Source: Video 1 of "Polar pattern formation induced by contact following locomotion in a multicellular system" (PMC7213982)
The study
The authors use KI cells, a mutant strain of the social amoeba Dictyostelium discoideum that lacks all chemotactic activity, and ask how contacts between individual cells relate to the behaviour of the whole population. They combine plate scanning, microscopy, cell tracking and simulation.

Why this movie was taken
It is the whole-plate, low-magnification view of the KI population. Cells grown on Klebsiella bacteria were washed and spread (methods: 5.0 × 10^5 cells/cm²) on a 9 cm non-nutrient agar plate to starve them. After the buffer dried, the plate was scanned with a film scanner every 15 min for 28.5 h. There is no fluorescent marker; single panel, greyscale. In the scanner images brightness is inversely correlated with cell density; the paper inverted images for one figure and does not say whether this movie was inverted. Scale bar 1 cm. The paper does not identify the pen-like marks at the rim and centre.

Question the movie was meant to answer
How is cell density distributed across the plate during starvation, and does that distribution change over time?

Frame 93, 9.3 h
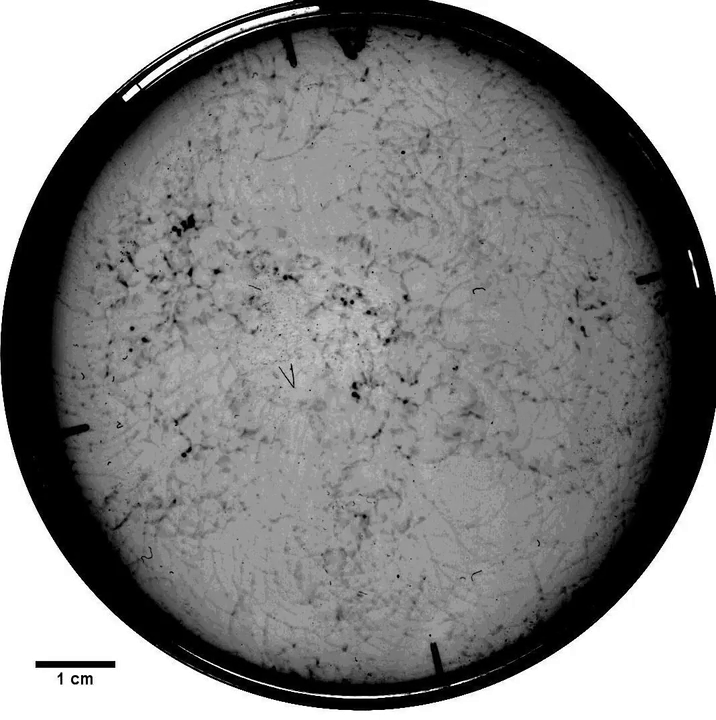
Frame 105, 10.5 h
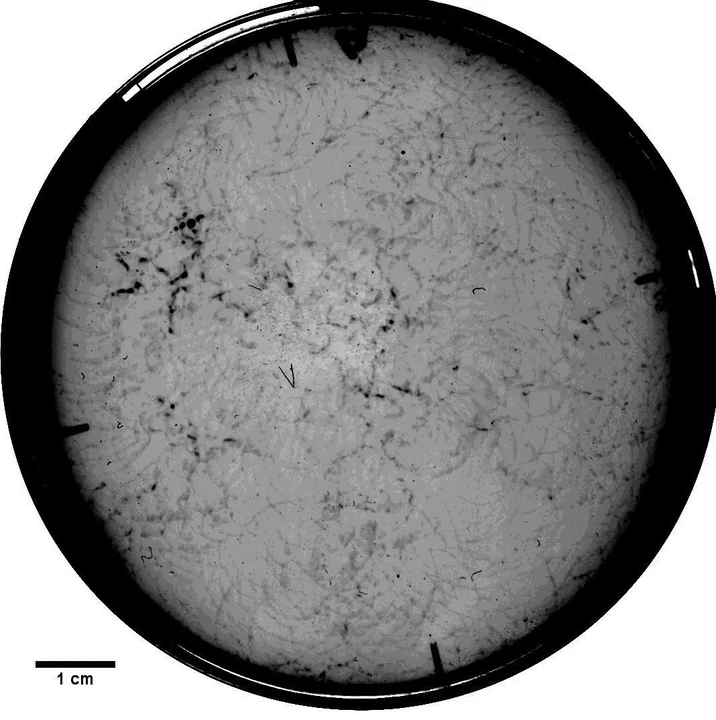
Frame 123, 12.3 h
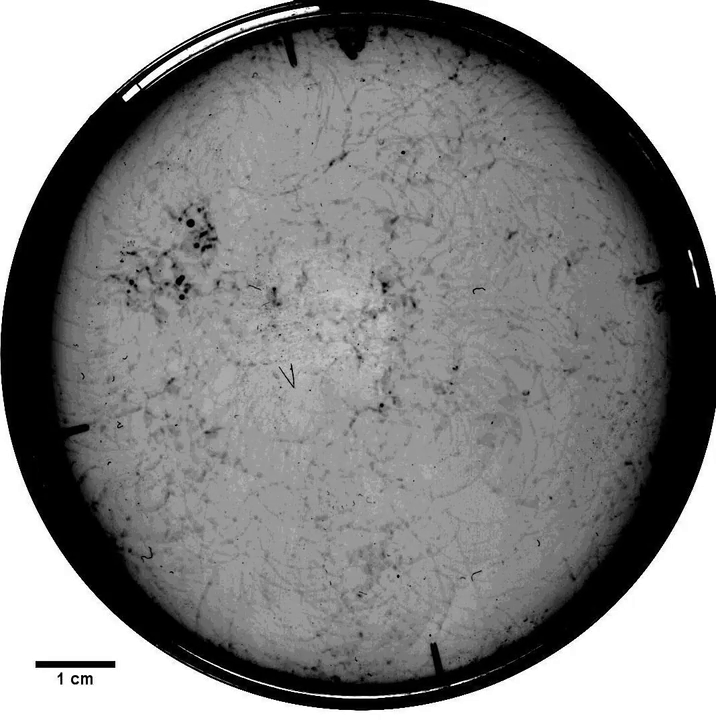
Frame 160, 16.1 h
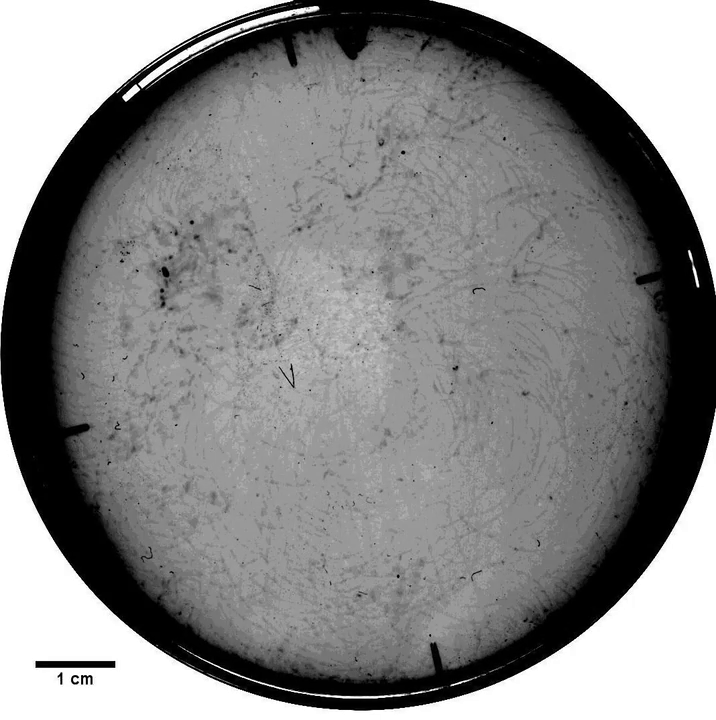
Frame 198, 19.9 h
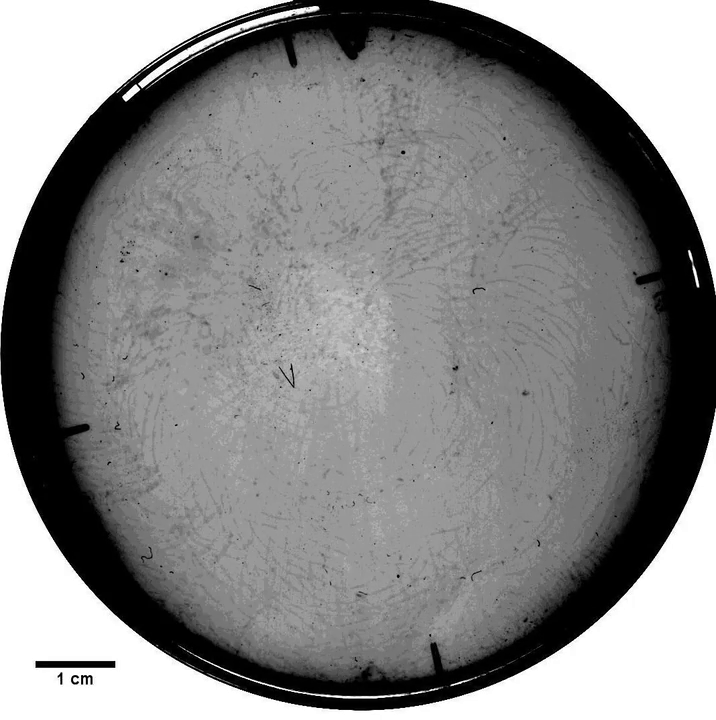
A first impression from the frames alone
Separate knots loosen into pale sheets in the same window, about 13.7-16.1 h. Seen: knots or lobed groups that are dark at 12.9-13.7 h become broad, pale, soft-edged patches by 14.7-15.5 h at sites a centimetre or more apart, while a few dense knots on the densest flank survive. Earlier, knots came and went independently. Established: starving Dictyostelium changes its adhesion proteins on a developmental timetable. Inference: a shared change of state, such as altered cohesion or contact signalling with starvation time, could release cells across the plate. Knots simply losing their supply as traffic becomes outward could look similar.

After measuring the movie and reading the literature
Cell knots fade singly, not on a timer
On one plate of starving amoebae that cannot chemotax, dense knots of cells do loosen around 13-16 hours, some into pale sheets, but each knot was about as likely to vanish then as hours earlier; the plate empties of knots mainly because fewer new ones form.

The first reader saw dark knots of amoebae turn into pale sheets at separate sites around 14-16 h and suggested a shared, starvation-timed release. The decisive tests of cause, plates starved for different times and an adhesion reporter, cannot be run here, and there is one KI plate. What can be tested is whether losses bunch in time. They do not, within the power available.

The loosening is real. Four of five traces at the named places lose their peak darkness at about 12.7-15.2 h; the fifth lasts to 18-19 h. A sheet remains at three of the four. Right of centre, two round knots shrink into a soft sheet while mean darkness barely changes, so cells spread.

A timer should make existing knots likelier to vanish in the window. Among 268 large knots, 15 were lost at 13.7-16.1 h against 16.1 expected from earlier hours; in a wider set of 570, 36 against 30.6 (P=0.19). None of eight combinations of threshold and size shows a significant excess. Knots turned into sheets hours earlier too. Against my reading, one of the eight gives a weak uncorrected excess at 12.5-13.7 h (33 versus 23.9, P=0.044). The wider set would detect a release of half the knots 91% of the time, the stricter sets far less often, and a 30% release is not excluded.

What falls is formation: births of large knots drop from 43 to 1.9 per hour. Faint knots also become rarer but keep forming. Meanwhile motion becomes better aligned and more outward. Births correlate with dark, converging, poorly aligned places, yet elapsed time still matters most after these are included. I infer that knots are pile-ups of crossing bands that form less often as traffic aligns and cells leave; ageing of the cells may add to this. None of these causes has been tested.

The source paper's Figure 1a shows dense patches at 5 h that are absent at 25 h, and its text describes gradual band alignment. Its simulations contain a dense-cluster regime at strong contact following. Knot turnover is not treated in the parts read. Kuwayama and Ishida (2013) already reported, in the same strain, structures becoming smaller and fewer with starvation, clusters forming on collision and separating, and loss when cells in front are removed. The tgrB1-null plate has no knots and cannot test timing.

Verdict: ordinary dispersal, made to look synchronous by following late survivors. Left as new is a count on one plate: near-constant loss per knot with falling formation.

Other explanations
(1) Synchronous timed release of cohesion (about 7%). For: 4 of 5 site traces soften within about 12.7-15.2 h; one of eight knot definitions shows a weak uncorrected excess, centred earlier, at 12.5-13.7 h. Against: no excess at 13.7-16.1 h in any of 8 definitions, with 91% power for a 50% release in the widest set; a flank knot outlasts the window by about 2 h; earlier knot-to-sheet events. A 30% pulse is not excluded.
(2) Gradual ageing of cells that lowers knot formation but not knot lifetime (about 20%, alone or as contributor). For: residual effect of time on births; soliton-like structures get smaller and fewer with longer starvation. In the source paper's simulations strong contact following at weak alignment gives dense clusters and other settings give bands, so a change of interaction could also thin out knots. Against: no readout of contact or adhesion; drainage of cells could give the same residual.
(3) Imaging or compression artefact (about 3%). For: background brightens (median 130 to 151); pale areas carry compression contours. Against: rim sample steady near 140; one site keeps full contrast while another fades.
(4) Selection of late survivors by the reader: compatible with the best explanation and enough to create apparent synchrony (inference).

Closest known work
Nearest: PMC3725511 (Kuwayama & Ishida 2013; opened), same strain. Structures get smaller and fewer with longer starvation; on collision they coalesce into clusters that glide in circles and then separate; a structure with the cells in front removed thins and disappears. Its supplementary figure and videos were not available here. What is left as new: counts of knot births and losses on a plate, showing loss per knot near constant while births fall, and release of some knots into pale sheets.
PMC7213982 (source; opened): gradual band alignment, simulated cluster and band regimes; no knot turnover in the parts read.
PMC13710842 (opened, passages): KI cells leaving a pellet; dense annulus, declining supply, dynamic clusters with fusion and fission in sparse cells. Imposed source, no spontaneous knots followed.
PMC4404348 (search result only, not opened): TgrC1 adhesion background.

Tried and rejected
First knot analysis returned nothing and was rewritten. The knot-count loss rate after 15 h looked like a pulse; separating births from losses removed it in large knots. A track-end sheet detector found few cases (0-17% of endings) and was replaced by a tile detector that recovers the right-of-centre case (15.2 h, near 410, 270) but misses others. One tile script crashed and was fixed. The knot threshold catches moving band fragments (about 2 px per scan), so the test was repeated on near-stationary knots and at four thresholds. My earlier statement that births simply stop holds for large dark knots only; faint ones continue at a lower rate. Alignment alone as the cause was rejected.

